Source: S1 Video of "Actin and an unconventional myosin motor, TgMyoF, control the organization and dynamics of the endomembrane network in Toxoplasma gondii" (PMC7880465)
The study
The authors fluorescently label organelles of the secretory pathway in this single-celled parasite, film them in living parasites growing inside human fibroblasts, and test how the cytoskeleton affects their position and movement.

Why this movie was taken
It is part of the basic description of the labelled compartments, in RH strain parasites with no drug treatment described. Left panel: AppleFP-Rab6 (magenta), a small GTPase whose location in the parasite was being re-examined. Middle panel: Syntaxin6-GFP (yellow), a marker of a post-Golgi compartment that has also been reported at the parasite periphery. Right panel: overlay of the two. The host cell is not labelled. The two channels were acquired one after the other, so fast-moving objects may appear slightly shifted between colours. Widefield live imaging at 37 °C, 2 frames per second (0.5 s apart), 112 frames, so about 56 s; no clock is printed. Scale bar 5 µm.

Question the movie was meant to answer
Where are the Rab6 and Syntaxin6 signals relative to each other in living parasites, and how, if at all, do their shape and position change over time?

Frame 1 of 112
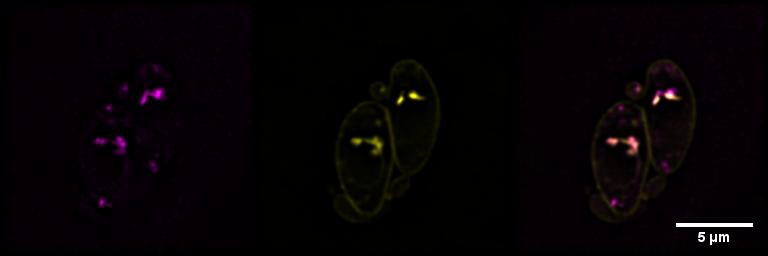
Two Toxoplasma tachyzoites lie side by side, probably within one vacuole in the unlabelled fibroblast. Outside division a tachyzoite has a single Golgi just apical to its nucleus. Cargo leaves it through post-Golgi, endosome-like compartments that sort proteins to the micronemes and rhoptries, while dense granules take a more direct secretory route. Rab6, a GTPase that cycles on and off membranes, regulates Golgi-linked transport in other eukaryotes; Syntaxin6 is a SNARE that helps drive membrane fusion. Filming both tests whether they share a compartment and whether it is static or constantly remodelled.

At the start, each parasite has one main Syntaxin6 compartment with two lobes across the cell. The dark area behind it is probably the nucleus, which would put the apical end on the compartment's other side. In the left-hand parasite a Syntaxin6 bridge joins the lobes. In the right-hand parasite Syntaxin6 leaves a gap and Rab6 spans it, so Rab6 marks membrane that may connect the lobes; sequential acquisition could add only a small offset. Two lobes could also mean early division: in other work the Syntaxin6 compartment elongates and divides before the nucleus (PMC3963449). Rab6 alone marks puncta near the basal poles and toward the apex. Syntaxin6 faintly outlines each parasite, at the plasma membrane or the inner membrane complex just beneath it, and small round bodies outside them, of uncertain identity.

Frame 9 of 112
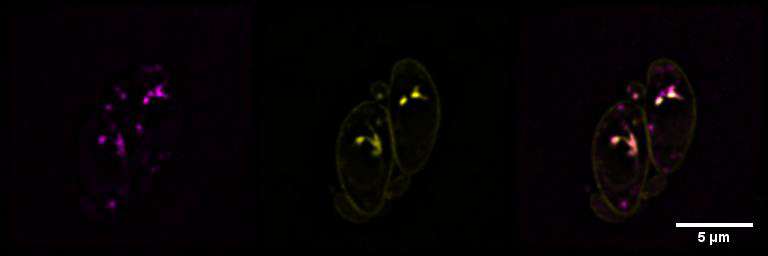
The post-Golgi compartment is remodelling within seconds. In the left-hand parasite its inner lobe draws out into a thin tubule toward the presumed apical end, clear by the last second of this 4 s interval. Rab6 and Syntaxin6 both label it, so it is probably an extension of their shared membrane, perhaps pulled by a motor. No piece has visibly detached. In the right-hand parasite, the Rab6 link between the two Syntaxin6 lobes weakens by 1.5 to 2 s and partly returns by 3.5 s, while Syntaxin6 stays out of the gap. By then the outer lobe also rises to an apical point in both markers, so Syntaxin6 membrane is reshaped there too and the two markers are not simply separate subdomains.

Rab6 at the right-hand parasite's basal pole splits: one punctum stays, and the other, without obvious Syntaxin6, runs forward along the side facing its neighbour, covering about 2.5 µm at roughly 0.6 µm/s. Such a steady, one-way path suggests motor-driven transport rather than diffusion. In other work, dense granules and Rab6 vesicles in *Toxoplasma* depend on actin and myosin F to move (PMC13120683); this could be similar, but neither is labelled. The left-hand parasite's basal punctum only jiggles locally.

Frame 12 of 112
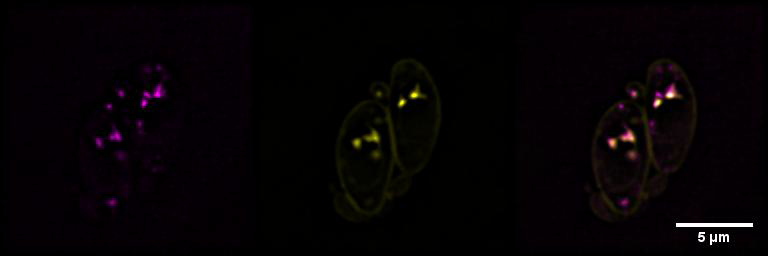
In the left-hand parasite, the post-Golgi compartment's inner lobe divides or pinches down to a neck too thin to resolve. Its basal end rounds into a dimmer body within 0.5 s and stays about 1 µm behind the lobe for the remaining second. Both Rab6 and Syntaxin6 label this body, so it probably comes from their shared membrane rather than being a Rab6-only carrier. It is also blurred, so part of it, and any neck, may lie out of focus; a faint strand along the inner side a frame later likewise leaves a tether possible. Fission is not proven. The apical tubule meanwhile shortens, suggesting that pulling is transient or that the membrane recoils. The two lobes stay joined by a thin bridge that Syntaxin6 marks more clearly than Rab6.

In the right-hand parasite, the outer lobe's apical point lengthens into a short spike carrying both markers, with Rab6 the broader, while the lobes themselves hold position. The Rab6 punctum that ran forward has stalled beside its neighbour and dims, perhaps leaving focus. Stop-and-go motion would fit intermittent motor engagement.

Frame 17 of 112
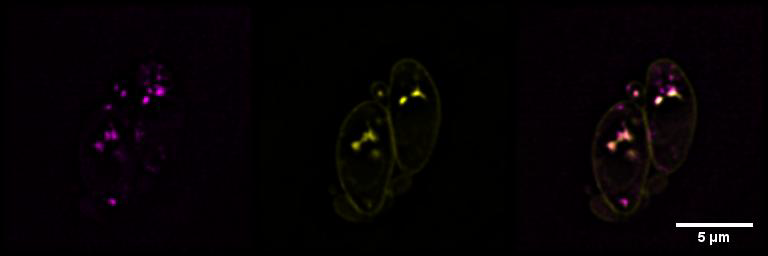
In the right-hand parasite, Rab6 membrane on the presumed apical side of the compartment is being remodelled faster than the Syntaxin6 lobes. Over the first 1.5 s it forms a V: one arm stands on the outer lobe, and the other leans over the inner lobe but by then joins the outer lobe's base more clearly. Within the last second the arms give way to a faint thin line and several puncta, some farther apically. Budding or tubule breakup could produce this, but so could vesicles entering focus. Syntaxin6 also runs into the outer arm as a thin spike, so the two membranes are at least partly continuous, with Rab6 enriched. The outer lobe also extends a short basal-pointing tail that then partly retracts.

The Rab6 punctum beside the neighbour was not finished: it brightens again, then drifts about 0.7 µm basally in the last second while dimming and spreading. Its reversal fits intermittent or bidirectional transport, or a loss of engagement followed by drift.

In the left-hand parasite, the separated body stays about 1 µm behind the inner lobe, with no tether resolved. The two lobes remain joined by a bridge, strongest in Syntaxin6, so not every constriction leads to separation.

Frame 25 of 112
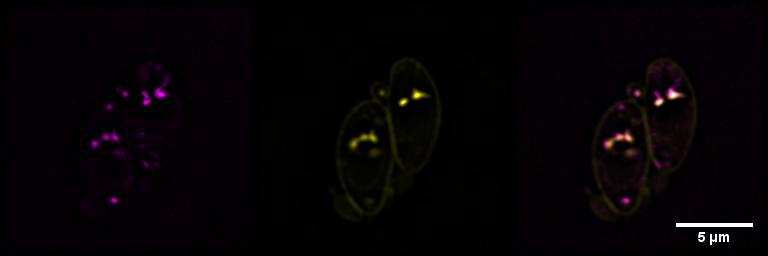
The right-hand parasite's post-Golgi compartment sends out thin tubules and draws them back within seconds. Rab6 beads apical to the outer lobe line up and by 1.5 to 2 s become one straight projection with it, while another rises from the inner lobe, each about 1 µm long. The beads therefore probably belonged to a thin, varicose tubule. By the end both have shortened: the inner lobe keeps a short stalk, and the outer lobe meets a faint oblique strand. That strand began as a separate Rab6 punctum toward the cell's side, so it may be a carrier or tubule touching the lobe. Syntaxin6 runs into the outer projection and marks a small bead near its tip, so both proteins reach the extension, with Rab6 enriched. Motor pulling followed by release would fit, but no tracks are labelled and no carrier visibly detaches.

The left-hand parasite's lobes stay bridged, more strongly in Syntaxin6 than Rab6, ending as a smoother arch. The separated body remains almost stationary behind them. Faint Syntaxin6 now coincides with the basal Rab6 punctum, so that structure is not purely Rab6 membrane.

The Rab6 punctum beside the neighbour fades, while faint Rab6 signal becomes clearer at the right-hand parasite's basal pole; whether they are related cannot be tracked.

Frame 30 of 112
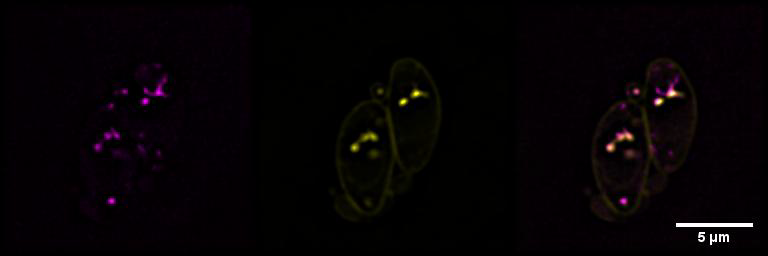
In the right-hand parasite, the post-Golgi compartment sends out Rab6-rich membrane again from much the same site. The outer lobe's Rab6 extension is a short stub at first and stands up as a stalk by 1.5 to 2 s. A Rab6 punctum stays about 1 to 1.5 µm away toward the cell's side, where the oblique strand had been; it is a possible released carrier, or simply the punctum present before that strand formed. In the last 0.5 s the stalk becomes an oblique tubule reaching toward it, so the two may have joined. Repeated growth from one lobe suggests a lasting export or tubulation site. The Rab6 patch above the inner lobe links sideways to the outer lobe by 1 to 1.5 s, becomes a spot, then joins the outer lobe again as a slanted strand, leaving the inner lobe compact. Membrane over one lobe may thus belong to the other. The Syntaxin6 lobes stay put.

In the left-hand parasite, the outer lobe rounds up and its bridge narrows without breaking, while the separated body stays still.

Faint Rab6 at the right-hand parasite's basal pole gives way to puncta farther forward. Dispersal of small carriers would fit, but individual puncta cannot be followed.

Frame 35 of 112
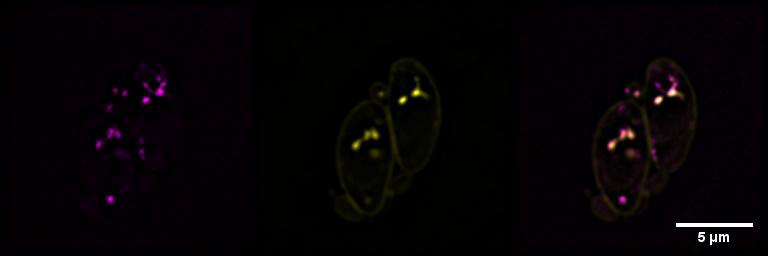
The left-hand parasite's post-Golgi compartment reinforces a connection instead of cutting it. The thin bridge between its lobes persists for the first second. The outer lobe then stretches toward the inner one and the gap refills in both markers, before the bridge narrows again by the end, most clearly in Rab6. Constriction here is therefore reversible, probably as membrane flows back into the neck, although tilting into focus could contribute. The separated body stays behind, showing no sign of rejoining.

In the right-hand parasite, the outer lobe's Rab6 tubule persists for the whole 2.5 s, swinging, straightening and ending beaded with a bent tip. Syntaxin6 follows it as a thin spike ending in a small bead, so both membranes are continuous along it, with Rab6 enriched. Beading could precede fission, but no carrier clearly leaves. The slanted Rab6 arm above the inner lobe alternates between strand and spot, and is mostly nearer in signal to the outer lobe's base than to the compact inner lobe.

Several Rab6 puncta now line the edge of that parasite facing its neighbour, along the earlier punctum's route, and shift only slightly. They may be held near the cortex or on an unlabelled track; the more central punctum disappears within 0.5 s, so its fate is unknown.

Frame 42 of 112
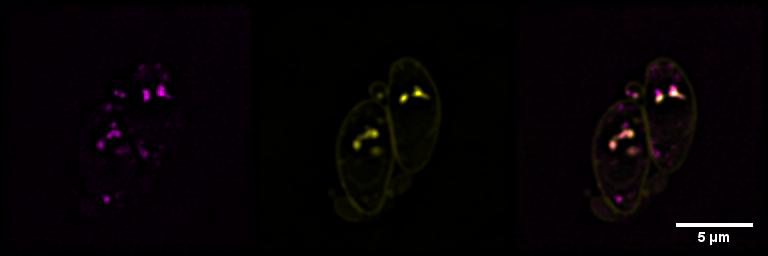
The right-hand parasite's post-Golgi compartment takes its long extension back in. The outer lobe's Rab6 tubule still stands tall at 0.5 s, shortens by 1.5 to 2 s and becomes a broad stub, with its Syntaxin6 spike shrinking too. Rab6 at the stub strengthens as this happens, and no carrier clearly leaves, so the simplest reading is recoil after lost pulling force. The earlier beading therefore need not have been a step toward fission. The slanted Rab6 arm changes partner: it is tied to the outer lobe at 1 s, loses that link by 1.5 s, settles onto the inner lobe by 2 to 2.5 s, and becomes an upright projection there by 3 s before shortening. This could be transfer of Rab6 membrane from one lobe to the other, although overlap of unconnected tubules would look similar. Each lobe ends with a compact Rab6 cap on its apical side, while Syntaxin6 holds position.

Rab6 along the edge facing the neighbour resolves to one punctum, which stays put for about 2 s, suggesting tethering, then dims as fainter puncta appear nearby; dispersal or focus could explain this.

In the left-hand parasite, the arch persists and the separated body stays still. A small Rab6 spot becomes distinct just apical to the arch, possibly a bud, although detachment is unproven.

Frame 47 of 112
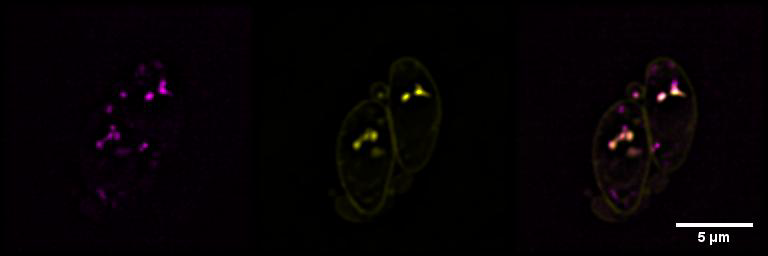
The right-hand parasite's post-Golgi compartment may now release a small Rab6 carrier. The inner lobe's apical Rab6 cap gives way within 0.5 s to a separate Rab6-only spot about 0.7 µm from the lobe, which stays nearby for a further 0.5 s and is gone by 1.5 s. Rab6 left on the lobe is compact and coincides closely with Syntaxin6. Fission would fit, as the strongest candidate so far, but a spot drifting through focus or an unresolved tether remains possible. The outer lobe instead re-extends its Rab6 stub into an upright projection about 0.5–1 µm long, again from the same site, over a stationary Syntaxin6 base.

In the left-hand parasite, the bridge between lobes thins by 0.5–1 s, more in Rab6 than in Syntaxin6, then refills, repeating the reversible constriction. The apical Rab6 spot remains on a short stalk, so that possible bud has not left. The basal punctum, mostly compact until now, elongates and dims, perhaps as clustered carriers spread apart or lose focus; the faint Syntaxin6 that lay with it weakens as well.

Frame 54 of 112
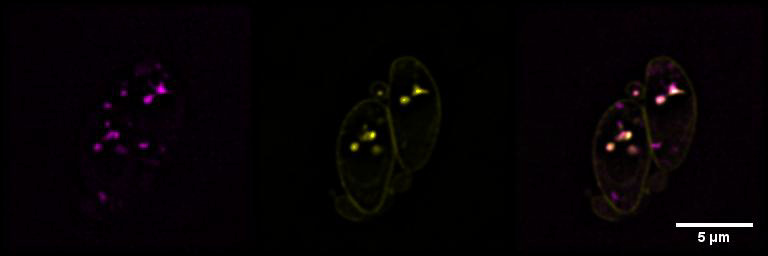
The left-hand parasite's post-Golgi compartment takes its constriction further this time. The bridge is still thin at 0.5 s, but by 2 s the outer lobe has rounded up with no resolvable link, and it stays so to the end. Fission or an extremely thin neck would both fit, and earlier necks refilled, so rejoining remains possible. The remaining strand stays with the inner lobe and is Rab6-rich, while Syntaxin6 concentrates at the lobe's inner end, showing subdomains within one structure. The apical Rab6 spot separates, nearly rejoins and separates again without leaving, more like a tethered bud than a released carrier.

In the right-hand parasite, the outer lobe's Rab6 projection shortens and leans toward the inner lobe; a faint link joins the lobes at about 3 s, then weakens. Rab6 beside the neighbour becomes a short rod about 0.6 µm long, held near the cortex.

The left-hand basal Rab6 punctum becomes compact again, weakening the earlier suggestion that carriers were dispersing.

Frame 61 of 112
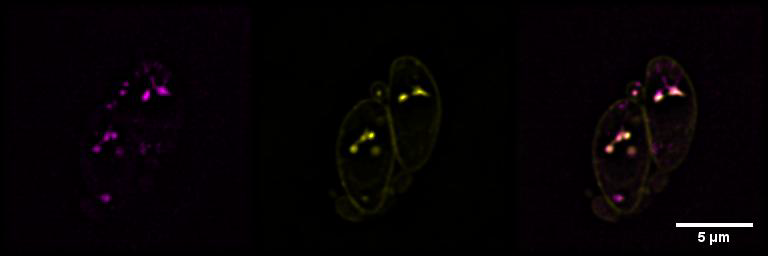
The left-hand parasite's post-Golgi compartment restores the link that seemed lost. The outer lobe is still separate at 0.5 s, sends out a short nub by 1 s, and is joined to the inner lobe by a thin strand by 1.5 s, which persists to the end. Syntaxin6 marks the strand clearly and Rab6 more weakly, so the earlier separation was more likely an unresolved neck than lasting fission, although rapid re-fusion is possible. The apical Rab6 spot likewise rejoins as a stalk, then shortens, supporting a tethered bud.

At this parasite's basal pole, a second Rab6 punctum appears beside the first by 1 s; the two then converge into one brighter spot by 3.5 s, through clustering or fusion. Faint Syntaxin6, lost while this structure was spread out, returns at the merged spot.

In the right-hand parasite, a Rab6 spot sits apical to the gap by 2 s and by 3 to 3.5 s is joined to the outer lobe as a strand, while the inner lobe's Rab6 only lengthens a little; Syntaxin6 stays in place. The spot may have been the end of an out-of-focus tubule, or a carrier contacting the lobe. The rod beside the neighbour compacts, holds position for about 2 s, then vanishes within 0.5 s as fainter puncta remain nearby; departure, dispersal or focus could explain this.

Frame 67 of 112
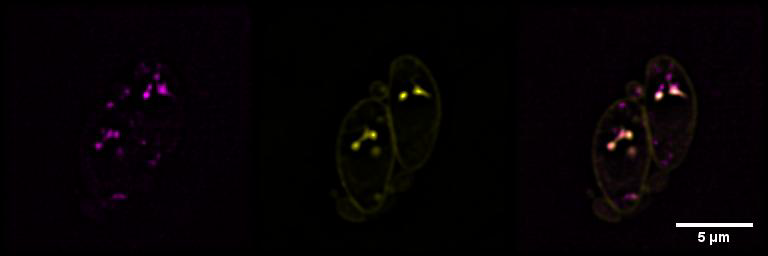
The right-hand parasite's post-Golgi compartment extends Rab6-rich membrane again while its Syntaxin6 lobes stay put. The inner lobe's short Rab6 stub lengthens from about 2 s and ends as a stalk with a distinct tip. The outer lobe's forked projections give way to one apical strand and spot. Either tip could be a forming carrier, but neither visibly leaves. In the left-hand parasite, the restored bridge persists throughout, so this connection can last for seconds, and the separated body remains still.

The left-hand basal Rab6 spot draws out along the cell by 1.5 s, dims, then becomes a rod lying across the pole. It could be a flexible tubule or clustered carriers, so its earlier convergence need not have been fusion.

Rab6 puncta also shift within or beside the Syntaxin6-outlined round body between the parasites' apical ends. Its internal signal in both markers then fades, probably leaving focus; it may enclose parasite cytoplasm, perhaps part of another parasite.

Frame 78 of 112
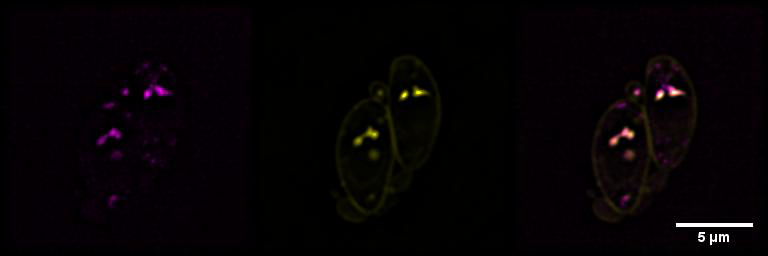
The right-hand parasite's post-Golgi compartment brings the Rab6-rich projections of its two lobes together. They stand apart above the lobes for about 2 s, then lean toward each other, and by 3 to 3.5 s their tips meet in an arch apical to the Syntaxin6 lobes. Each tip could have fused with the other or only touched it. By the end the arch has sunk and Rab6 gathers in the gap between the lobes while Syntaxin6 stays out of it. Neither tip visibly leaves, so extension ends in contact and withdrawal rather than release.

The left-hand parasite's compartment refills its bridge again. The neck is still thin at 1 s, but by 2 s the outer lobe stretches toward the inner one and both markers fill a connection that, after brief thinning, is thick to the end. Membrane probably flows between the lobes through a neck that only sometimes narrows, while the separated body stays put.

The left-hand basal Rab6 structure swings from lying across the pole to lying along the cell within 1 s, compacts, then becomes hooked. That favours a flexible tubule, though clustered carriers remain possible.

A compact spot with both markers sharpens inside the small round body by 2 to 3 s and persists, supporting the idea that its earlier fading was loss of focus.

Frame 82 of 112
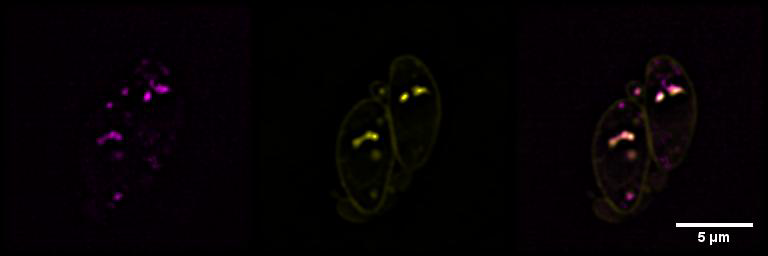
The right-hand parasite's post-Golgi compartment shifts its Rab6-rich membrane from between the lobes to the outer lobe. Rab6 still spans much of the gap at first. By 1 s the gap is clearer and the Rab6 membrane slants from the outer lobe toward the inner one; by 1.5 to 2 s it carries a thin strand toward the presumed apical end. The inner lobe is left compact, with both markers closely matched. Retraction is therefore followed by renewed extension, with no carrier clearly leaving and the Syntaxin6 lobes nearly still.

In the left-hand parasite, the bridge persists in both markers as the arch smooths, and the separated body stays put.

Two Rab6 structures at opposite ends of that parasite compact. The one near its apex shortens from a rod to a spot within 1 s without travelling, and the basal hook straightens, then rounds up by 2 s. Both could be short flexible tubules changing orientation or recoiling, or clustered carriers; an end-on view would also look compact.

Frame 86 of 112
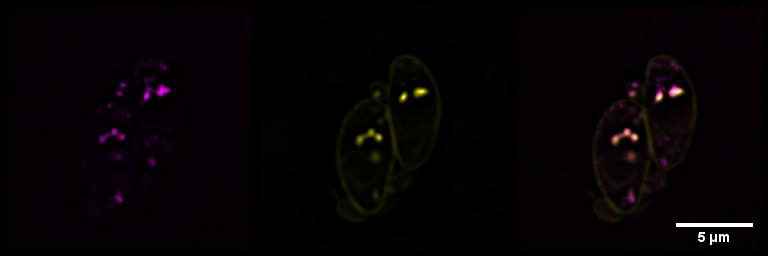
The left-hand parasite's post-Golgi compartment turns from a smooth arch into a chain of three beads within 2 s. Rab6 and Syntaxin6 thin together between an outer, a middle and an inner bead, most clearly in the last second, but links remain. Two necks in one structure suggest that tension or membrane flow is redistributing shared membrane. Earlier necks refilled, so this need not lead to fission; the separated body stays put.

In the right-hand parasite, the inner lobe sends a thin Rab6 tail basally at 0.5 s, the opposite way to earlier projections; it withdraws over the next second or so, and faint Rab6 rises from the lobe's apical side instead. The outer lobe's slanted Rab6 strand recedes by 1 s to leave a short apical stub. Extension is therefore not confined to one direction or one lobe, over nearly stationary Syntaxin6, and no carrier release is clear.

Diffuse basal Rab6 there gathers into one spot by about 1.5 s, through clustering or focus. The left-hand basal spot re-extends a short tail, again favouring a flexible tubule. Two Rab6 spots are again distinct in the small round body, as at several earlier times, so the second need not be newly made.

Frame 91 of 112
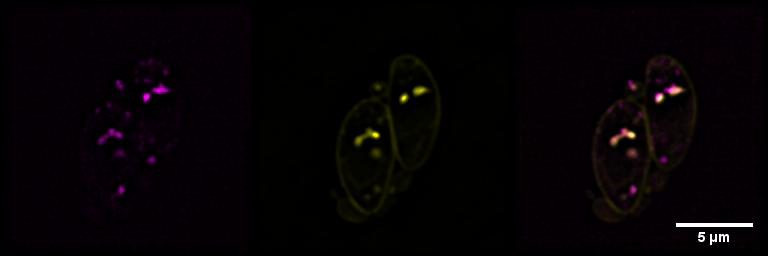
The left-hand parasite's post-Golgi compartment puts out another apical stalk and then undoes its three-bead pattern. The middle bead sends up a Rab6-rich stalk at 0.5 to 1 s, with weaker Syntaxin6 at its base, and draws it back by 2 s, releasing nothing visible. Meanwhile the neck between the outer and middle beads thins, becoming barely resolvable by 1.5 to 2 s. Within the next 0.5 s the outer bead stretches inward and both markers refill the link, while the middle and inner beads broaden into one segment. Beading was therefore again reversible, probably as membrane flowed back along a continuous tube. Syntaxin6 remains strongest at the inner end, and the separated body stays put.

In the right-hand parasite, the inner lobe's apical Rab6 stub shrinks until that lobe is compact at 1.5 s. Rab6 then reaches across the gap by 2 s and ends as a short projection from the outer lobe toward the inner one. Projections thus also point between lobes, but membrane exchange is unproven.

The left-hand basal Rab6 structure bends, straightens and compacts without travelling. In the small round body, the two Rab6-rich spots alternate between separate and joined, so they may be parts of one flexible structure.

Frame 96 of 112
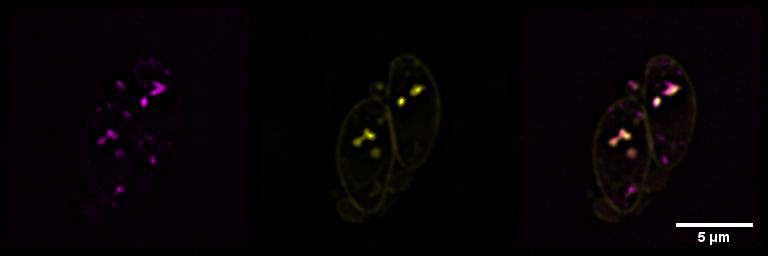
The right-hand parasite's two post-Golgi lobes begin to draw apart. From about 1 s the inner lobe moves basally, by roughly 0.2 µm, and the distance between the Syntaxin6 peaks grows from about 1.1 to 1.25 µm. The outer lobe also tilts from crosswise to oblique, so neither lobe is a fixed base; pulling on the inner lobe, or swinging of the whole compartment, would fit. Rab6 on the outer lobe points at the inner one throughout. It also carries a small apical stub at 0.5 to 1 s, curls into a loop by 2 s and is forked at the end, with one arm apical and one toward the inner lobe. The inner lobe stays compact and separate, so the earlier reach between lobes did not leave a lasting join.

In the left-hand parasite, both markers persist through the bridge while the inner segment shortens and bends, and the separated body stays put.

The left-hand basal Rab6 structure stretches along the cell by 1 s, holds for about 1 s, then recoils to a spot with a faint tail. Faint Syntaxin6 forms a similar rod there, again hinting that this probable tubule is not purely Rab6 membrane.

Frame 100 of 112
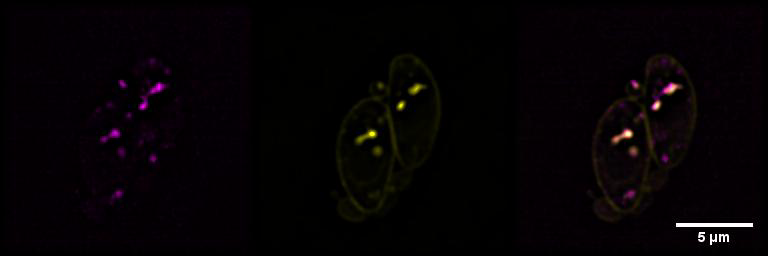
The right-hand parasite's post-Golgi compartment bridges its separating lobes with Rab6-rich membrane, as it did more briefly before. The inner lobe swings a further 0.3 to 0.4 µm basally, mostly in the first second, and the distance between lobes reaches about 1.5 µm, its widest so far. The outer lobe's apical arm is lost within about 1 s, while faint Rab6 rises from the inner lobe at 0.5 s. By 1 to 1.5 s a thin strand spans the gap, and it persists to the end. Syntaxin6 stays in the lobes with no resolvable signal in the link, again placing Rab6 on the thinner, more mobile membrane. The inner lobe also tilts toward its partner, which would fit a real tether being drawn out between parting lobes. Touching but unfused tubules would look the same, so membrane exchange remains unproven.

In the left-hand parasite, the bent inner segment straightens and rounds up within 1 s, leaving a dumbbell whose neck narrows but holds in both markers. Syntaxin6 stays strongest at the inner end, and the separated body does not move.

That parasite's basal Rab6 structure compacts by 1 s and stretches out again by 2 s without travelling, another extension and recoil cycle.

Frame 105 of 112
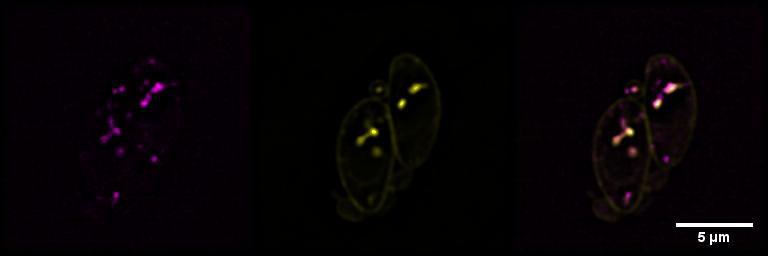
The left-hand parasite's post-Golgi compartment puts out a new branch beside its existing bridge. Its inner lobe is slightly humped at 0.5 s, then by 1 s carries a stalk toward the presumed apical end, which lasts to the finish at nearly 1 µm. Rab6 dominates the stalk, with faint Syntaxin6 in it, while Syntaxin6 stays concentrated in the lobe and bridge, so this parasite also sorts Rab6 into its projecting membrane. The first tubule, the tethered bud and a later brief stalk arose near here, suggesting a recurrent site. Nothing detaches, and the separated body stays put.

In the right-hand parasite, the Rab6-rich link between lobes persists, now for about 3.5 s in all, though it thins and thickens. The lobes stay about 1.5 µm apart for 1.5 s and then close to about 1.3 µm as the inner lobe comes back apically. A contracting tether would produce this, but so would a change in whatever moved the lobe. A faint Rab6 strand also reaches from the outer lobe toward the cell's side at the end.

The left-hand basal Rab6 structure compacts, then elongates along the cell by 2.5 s, again reorienting in place. The small round body's two spots keep separating and merging.

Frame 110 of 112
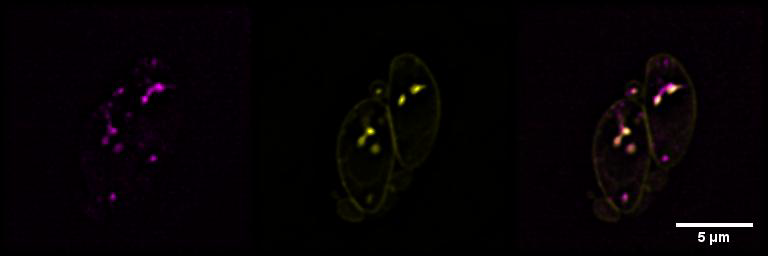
The right-hand parasite's post-Golgi compartment keeps its Rab6-rich link between lobes, now for about 6 s, and thickens it. The link thins for the first 1.5 s, then refills within 1 s into a continuous arc. The inner lobe keeps returning toward its partner, so the lobes are now about 1.2 to 1.3 µm apart, and it stretches along the same line. Shortening and thickening together suit a real membrane tether that takes up slack, or membrane flowing into it. Syntaxin6 still stops at the lobes, so Rab6 again marks the connecting membrane; exchange of contents remains untested.

In the left-hand parasite, the apical stalk stays attached but dims after about 1 s, through thinning or tilting out of focus, and releases nothing visible. The outer lobe rounds up and swings basally around the inner lobe as their bridge narrows, yet both markers still trace the neck. The separated body, blurred until now, brightens and sharpens, so it is probably coming into focus; no neck appears as it does, which favours true separation.

That parasite's basal Rab6 structure briefly resolves into two spots at 1 s, then compacts into one. This keeps clustered carriers possible alongside a flexible tubule. The small round body's two spots also end close together, nearly as one.

